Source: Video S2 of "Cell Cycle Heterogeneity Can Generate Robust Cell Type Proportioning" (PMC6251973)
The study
The authors use the social amoeba Dictyostelium discoideum, whose single cells grow and divide while fed and become prestalk or prespore cells after starvation. They film and track single cells to ask whether the cell cycle position of a growing cell is related to its later fate.

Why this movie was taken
It is an example of growing cells at low density, before any differentiation is induced. The cells carry a PCNA-RFP reporter inserted in a chromosome; PCNA is a DNA replication protein, and its localisation inside the cell is used to read cell cycle phase. One grey-scale fluorescence field is shown, with no printed clock or scale bar. The methods give widefield imaging every 4 min for 16 h for PCNA-RFP cells, but the 193 frames do not clearly match this, so the interval is unsure. The strain is probably wild-type AX3 in normal glucose medium; this is not stated for the movie.

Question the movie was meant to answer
How does PCNA-RFP localisation in single cells change over time, and how does it relate in time to cell division?

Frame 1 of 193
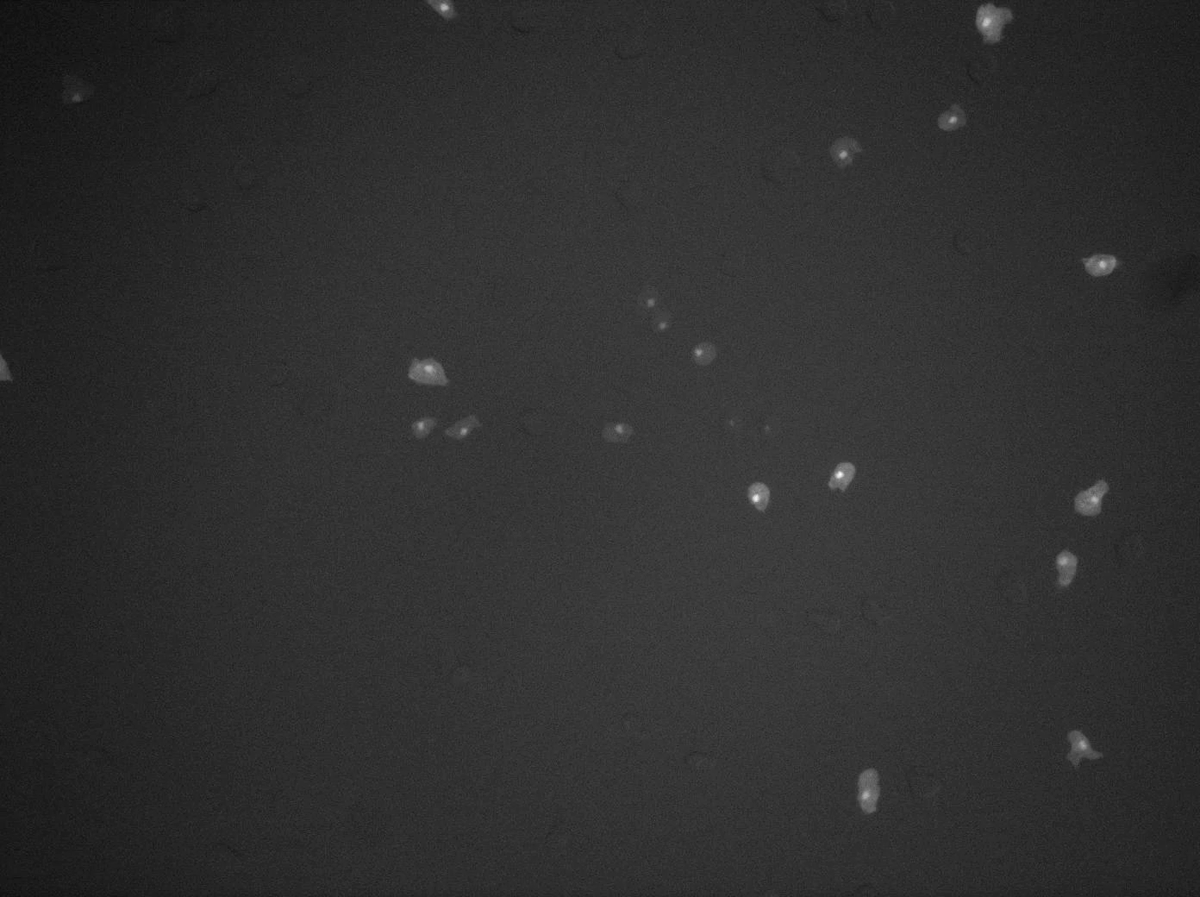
These are free-living Dictyostelium amoebae in their growth phase, each crawling and feeding alone before starvation would make them aggregate and choose prestalk or prespore fate. PCNA is the sliding clamp that holds DNA polymerase on its template, so PCNA-RFP should fill the nucleus and gather at replication sites during S phase. In earlier work, Dictyostelium showed almost no G1: daughters enter a short S phase soon after mitosis, then spend most of the cycle in G2, and nuclear PCNA disperses into the cytoplasm at mitosis. Following single cells through division can therefore place each PCNA pattern on a cycle clock.

At the start, about twenty fluorescent cells are scattered and mostly separate, and most have one compact bright nucleus over weaker cytoplasm, as expected for interphase. The irregular outlines and blunt projections fit motile cells extending pseudopods. Nuclear contrast varies: it is strong in two neighbouring cells in the close-up and weaker in several others, which could reflect cycle phase, focus or cell thickness. Total brightness also varies, probably because reporter levels differ between cells, so position within the cell matters more than intensity. At this magnification one frame cannot separate S-phase foci from diffuse nuclear PCNA, and no cell is clearly dividing. The cells are probably unsynchronised.

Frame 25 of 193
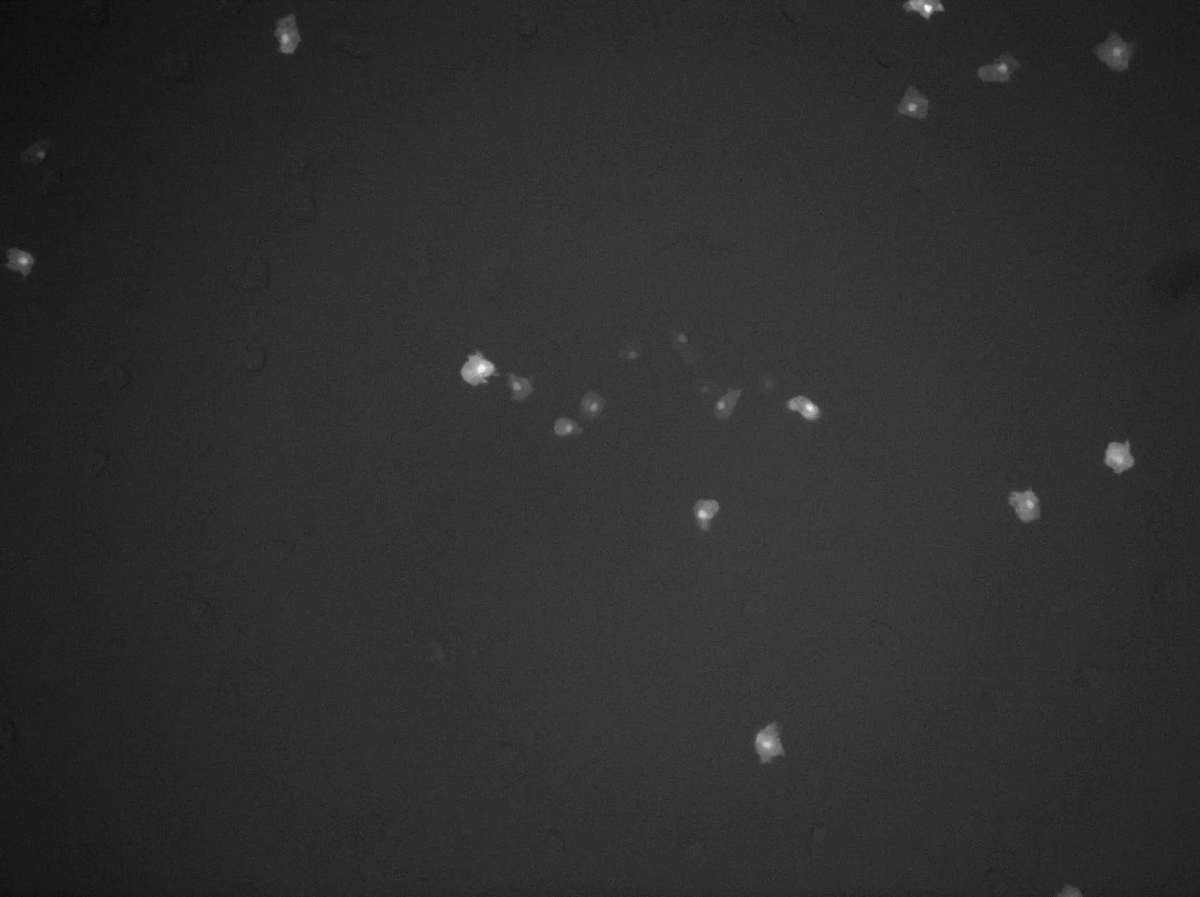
The amoebae spend this interval almost entirely in interphase, crawling as individuals and keeping PCNA concentrated in the nucleus. The cell lowest in the close-up shows this best: it repeatedly remodels its outline and ends about three body lengths from its start, yet one bright nucleus is visible throughout, carried along by cytoplasm that is probably driven by actin-based pseudopods. Where cells meet, as two do near the top right early on, they part again, as expected of fed cells not aggregating.

One dim amoeba near the upper-left edge passes through mitosis. Its nucleus is bright at frame 14, PCNA fills a smooth, round cell at 15, and at 16 the cell is drawn out with a small bright nucleus at each end. One nucleated daughter is visible at 17; the other has probably crawled past the border. PCNA therefore escapes and returns within about two intervals.

The dim central group still numbers about eight. With G2 dominating the cycle in earlier work, most cells are probably in G2, though S-phase foci remain unresolved. Faint, shifting outlines probably mark amoebae with little or no reporter, so the true density may be higher than the fluorescence suggests.

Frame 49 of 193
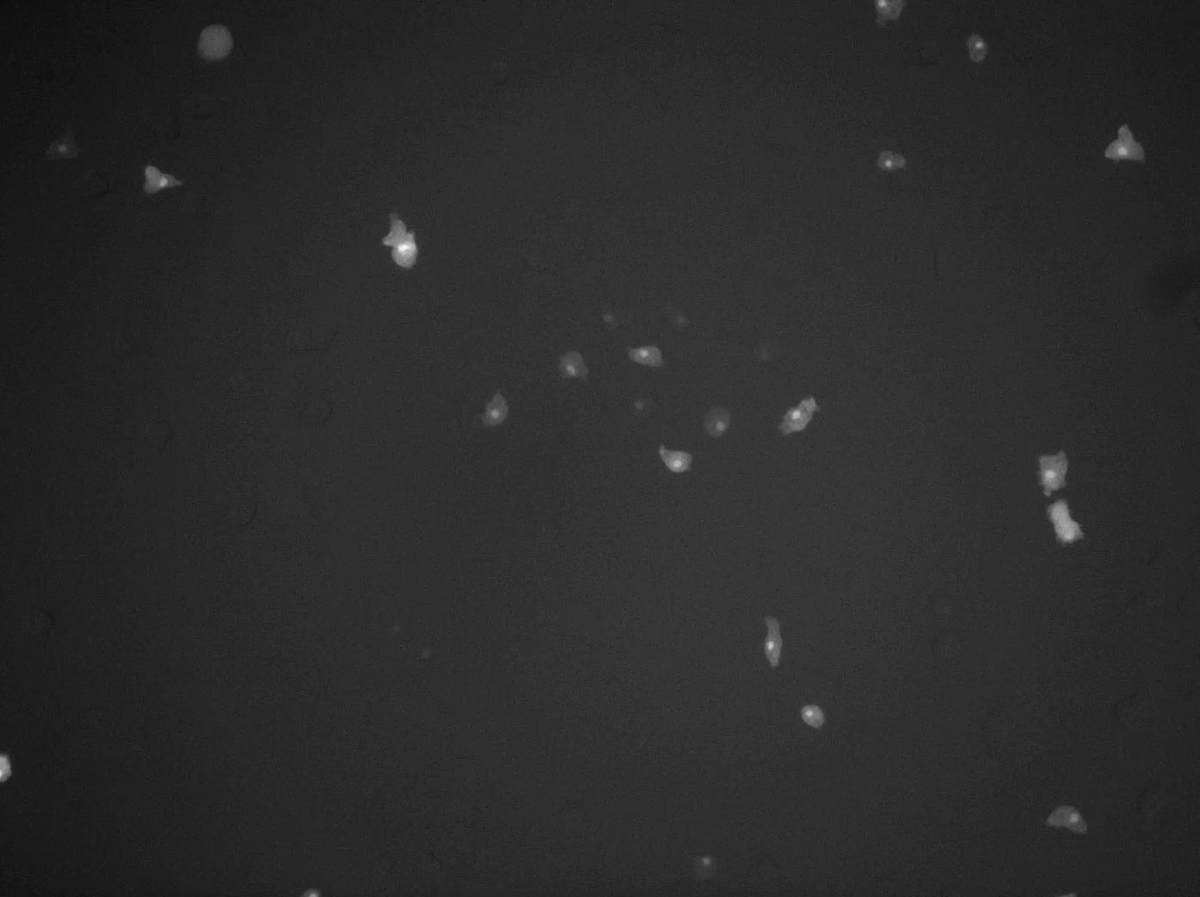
Mitosis becomes easy to see: two amoebae divide, and two more have entered it by frame 49. One near the upper right is nucleated at frame 30, evenly labelled and oval at 31, and two small nucleated cells at 32. The cell lowest in the earlier close-up follows. It still has nuclear PCNA at 32, is compact with evenly spread signal at 33, and by 34 two smaller daughters stand apart, each with a bright nucleus. PCNA therefore leaves the nucleus, returns before or soon after the daughters separate, and stays nuclear as they crawl off. Given the minimal G1 in earlier work, they are probably entering S phase, though no foci are resolved.

At frame 49 the cell near the top left, nucleated at frame 48, is smoothly round with uniform PCNA, matching mitotic rounding as the cortex stiffens and pseudopods retract. The lower of the touching pair at the right is elongated and lacks a distinct nucleus, so it may be dividing too. Most others remain nuclear, as expected if mitosis is brief and the population unsynchronised.

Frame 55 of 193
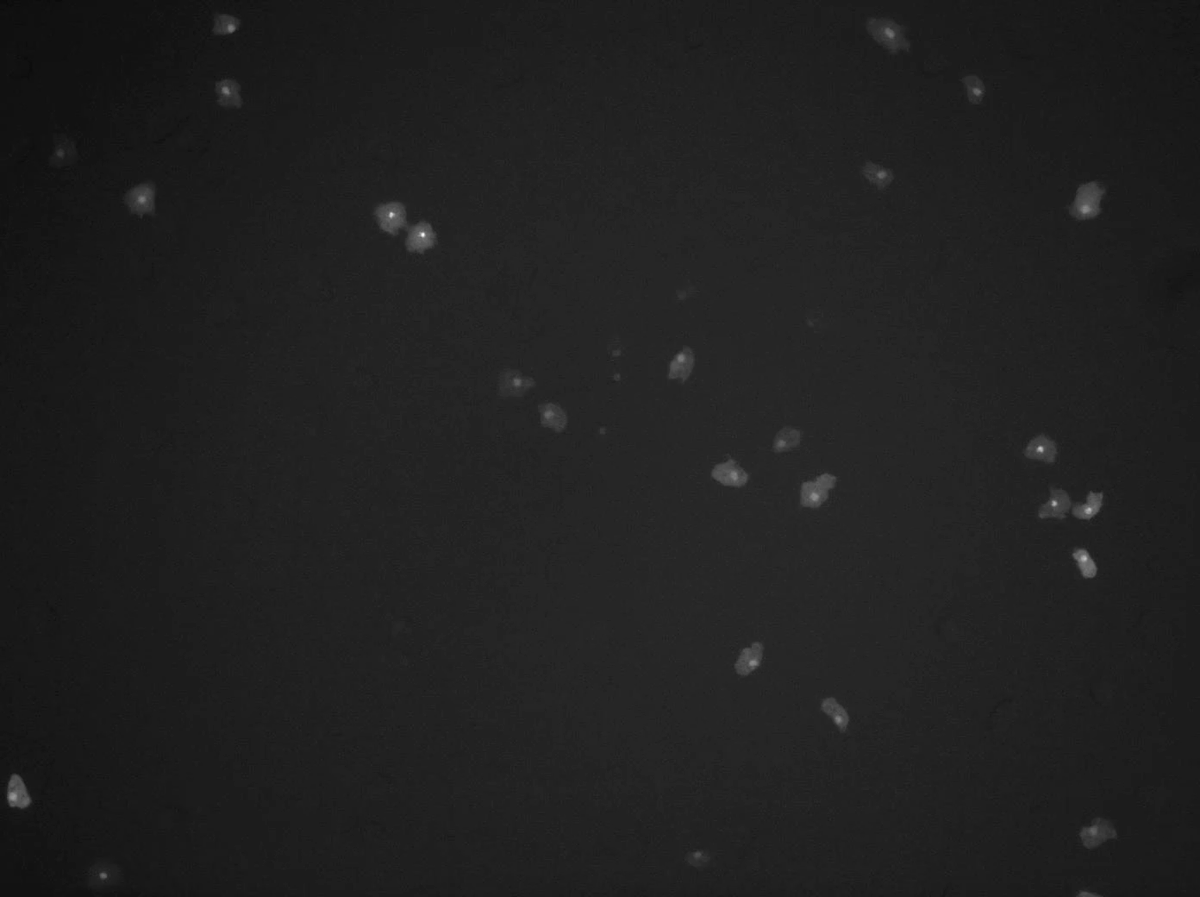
Five amoebae complete mitosis in this interval, and all follow the same order: PCNA disperses, then the cell splits with PCNA concentrated in both daughter nuclei. The two suspected cells at frame 49 were indeed dividing, since each is two nucleated cells by frame 50. The upper partner of the right-hand pair keeps a broad nucleus through frame 52, is rounded with dispersed PCNA at 53 and is two daughters at 54. The bright cell at the upper left does the same one frame later. A very faint cell in the central group is diffuse at 50 and two small nuclear spots at 51, so the switch does not depend on reporter level.

In all five the dispersed state appears in only one frame, so the nucleus loses and regains PCNA within two frame intervals. Nuclear import probably restarts as the mitotic state ends, making PCNA available for the S phase expected soon afterwards. The daughters' compact, bright nuclei fit this, but reimport alone could produce them.

The right-hand pair divided about four frames apart, so they may be sisters, though their ancestry is not established here. Most other cells remain in interphase.

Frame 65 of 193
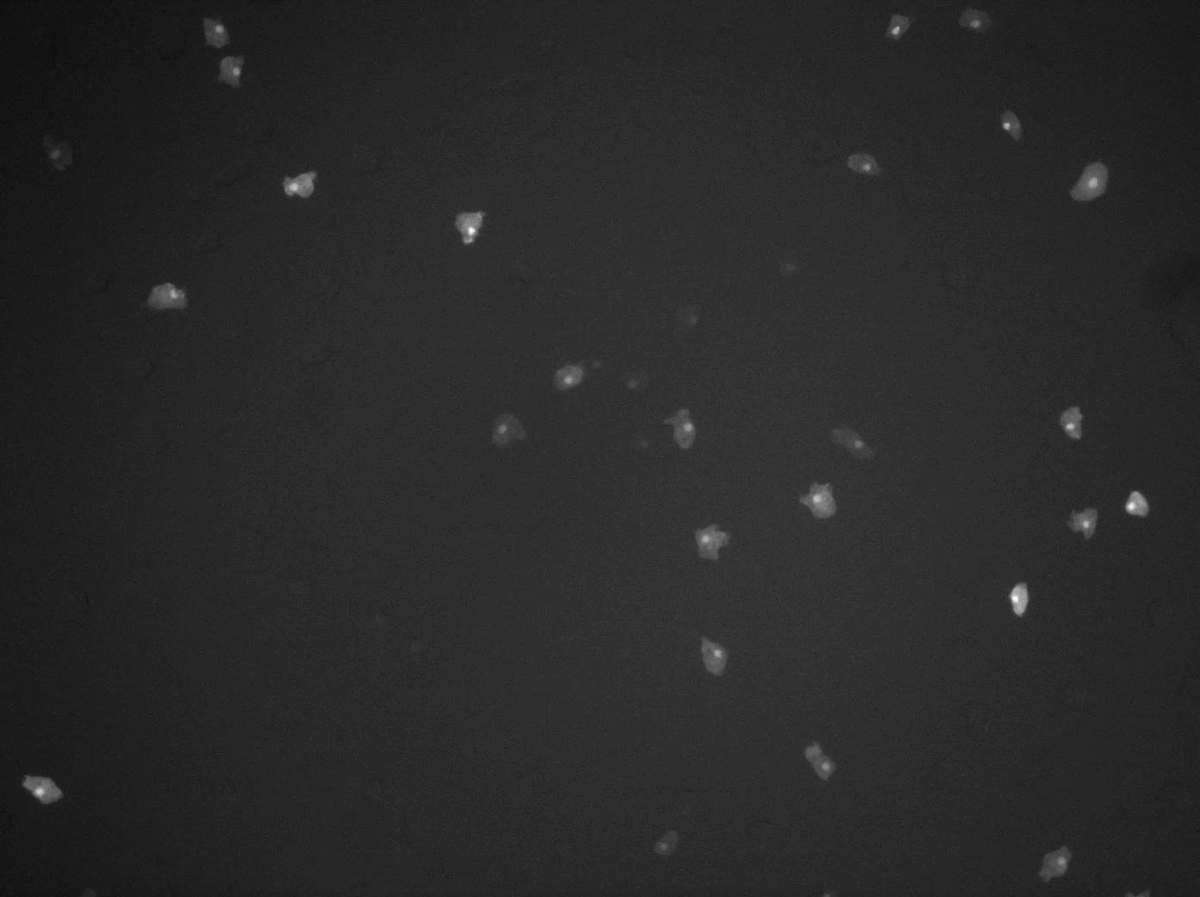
The amoebae mostly return to interphase, and the recent daughters resume solitary crawling. The bright sisters at the upper left, almost touching after cytokinesis, end several body lengths apart, and the four daughters at the right also spread out. Each keeps PCNA in a compact, bright nucleus, so nuclear retention outlasts reimport. The daughters are probably in or just past S phase, but without resolved foci this rests on the short G1 known from earlier work.

One more division occurs near the upper right edge and shows the same switch: a large amoeba has a bright nucleus at frame 58, is a smooth cell with evenly spread PCNA at 59, and by 60 is two adjacent nucleated daughters, which then separate. Here too, dispersal fills a single view.

The large cell below them keeps a broad nuclear signal and does not divide. Its size would suit late G2, though size alone cannot establish phase.

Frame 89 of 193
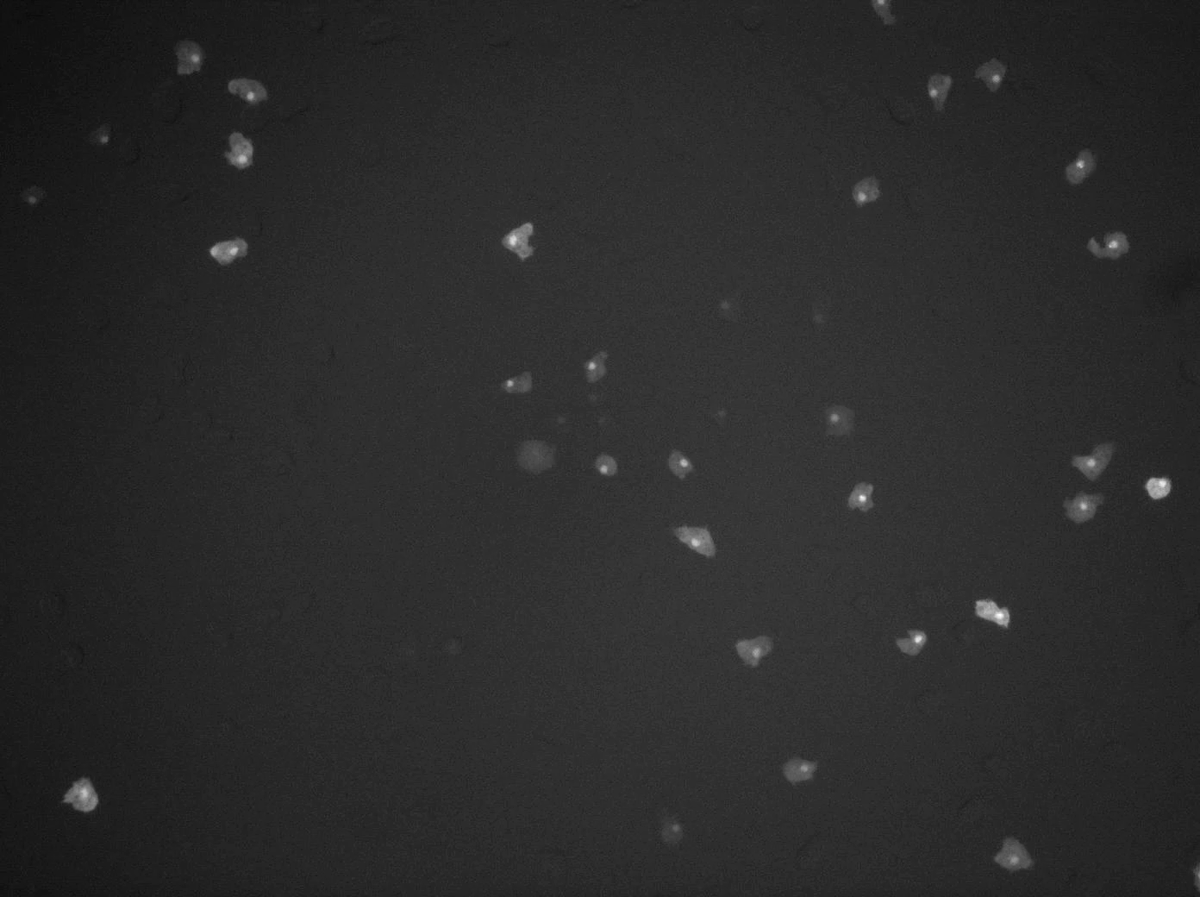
Another set of amoebae reaches mitosis, each on its own schedule: six cells give rise to daughter pairs, and a seventh, in the central group, is round and evenly labelled at frame 89. The large upper-right cell suspected of being in late G2 keeps a broad nucleus, whose PCNA forms an open ring or crescent around a darker region at 80-82, perhaps a nucleolus that excludes it. The signal is dispersed at 83 and the cell is two at 84. A cell left of the right-hand group spreads and enlarges with a nucleus still visible at 81, is a smooth oval with dispersed PCNA at 85, and is two nucleated daughters at 86. Two central cells, a very faint neighbour and a dim cell at the far left pass through the same even state at 71 or 75 and are paired nuclei one frame later. One central pair shows both nuclei at 72 while still joined, so PCNA can return before the daughters part.

In other work, the Dictyostelium nuclear envelope persists through mitosis but becomes permeable (PMC10216430), which would explain PCNA's rapid escape and return. The earlier daughters stay nucleated and do not divide again, as expected if a long G2 follows brief replication.

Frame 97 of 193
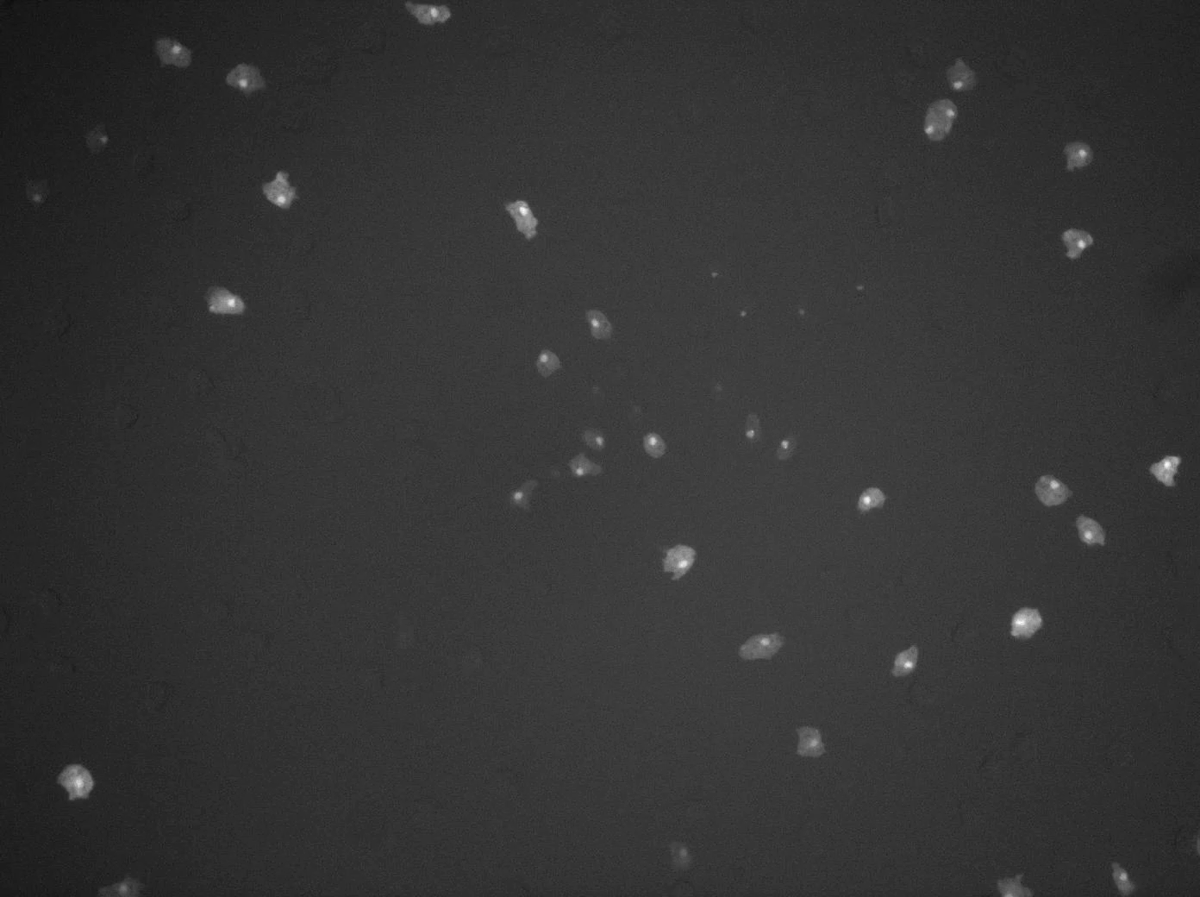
Mitosis continues as brief, cell-by-cell events against an interphase background. The round cell in the central group was indeed dividing: at frame 90 it is elongated and already holds two small nuclei in one joined body, and by 91 it is two daughters. A cell to its right shows the whole switch: its nucleus is still bright at 90, PCNA is even through a smooth oval at 91 and 92, and two compact nuclei stand apart at 93. Their cytoplasm is barely visible at first but clearer by 97. Rapid nuclear import may briefly deplete it, although flattening during cytokinesis could also dim it.

Two faint neighbours above also divide almost together: one is diffuse at 94 and 95, the other still nucleated at 94 and diffuse at 95, and both are paired bright spots at 96. Such close timing would fit sisters, whose ancestry is not established here.

The two-nucleus outline at the upper right is probably two touching amoebae rather than another mitosis, since a third cell crawled up to join an existing pair and none lost nuclear PCNA.

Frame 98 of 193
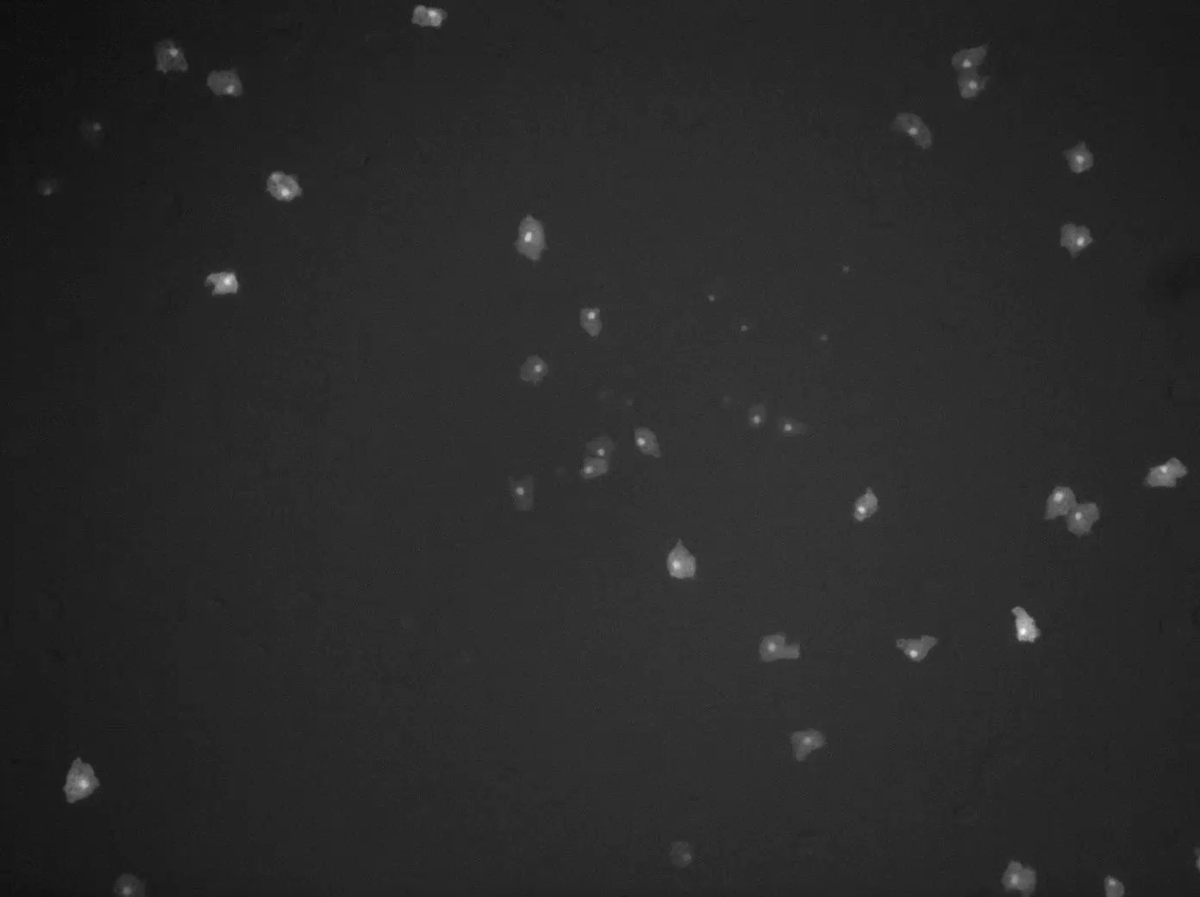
The amoebae spend this single interval in interphase: none loses nuclear PCNA and none divides, so the cluster of mitoses just seen has paused. The two-nucleus outline at the upper right resolves into separate mononucleate amoebae, one crawling away while the other touches the neighbour above. Because both nuclei stay bright throughout, this supports contact between interphase cells rather than mitosis.

Two other pairs, one in the central group and one at the right, come into contact, yet each partner keeps its own nucleus. Touching cells could therefore be mistaken for late cytokinesis without the preceding PCNA dispersal. The four faint new daughters spread slightly further apart with PCNA still nuclear, as expected if they have left mitosis.

The bright cell at the upper left becomes rounder but keeps its nucleus, so it has not entered the dispersed state. Darker patches in its cytoplasm may be vacuoles or macropinosomes, which would exclude the reporter.

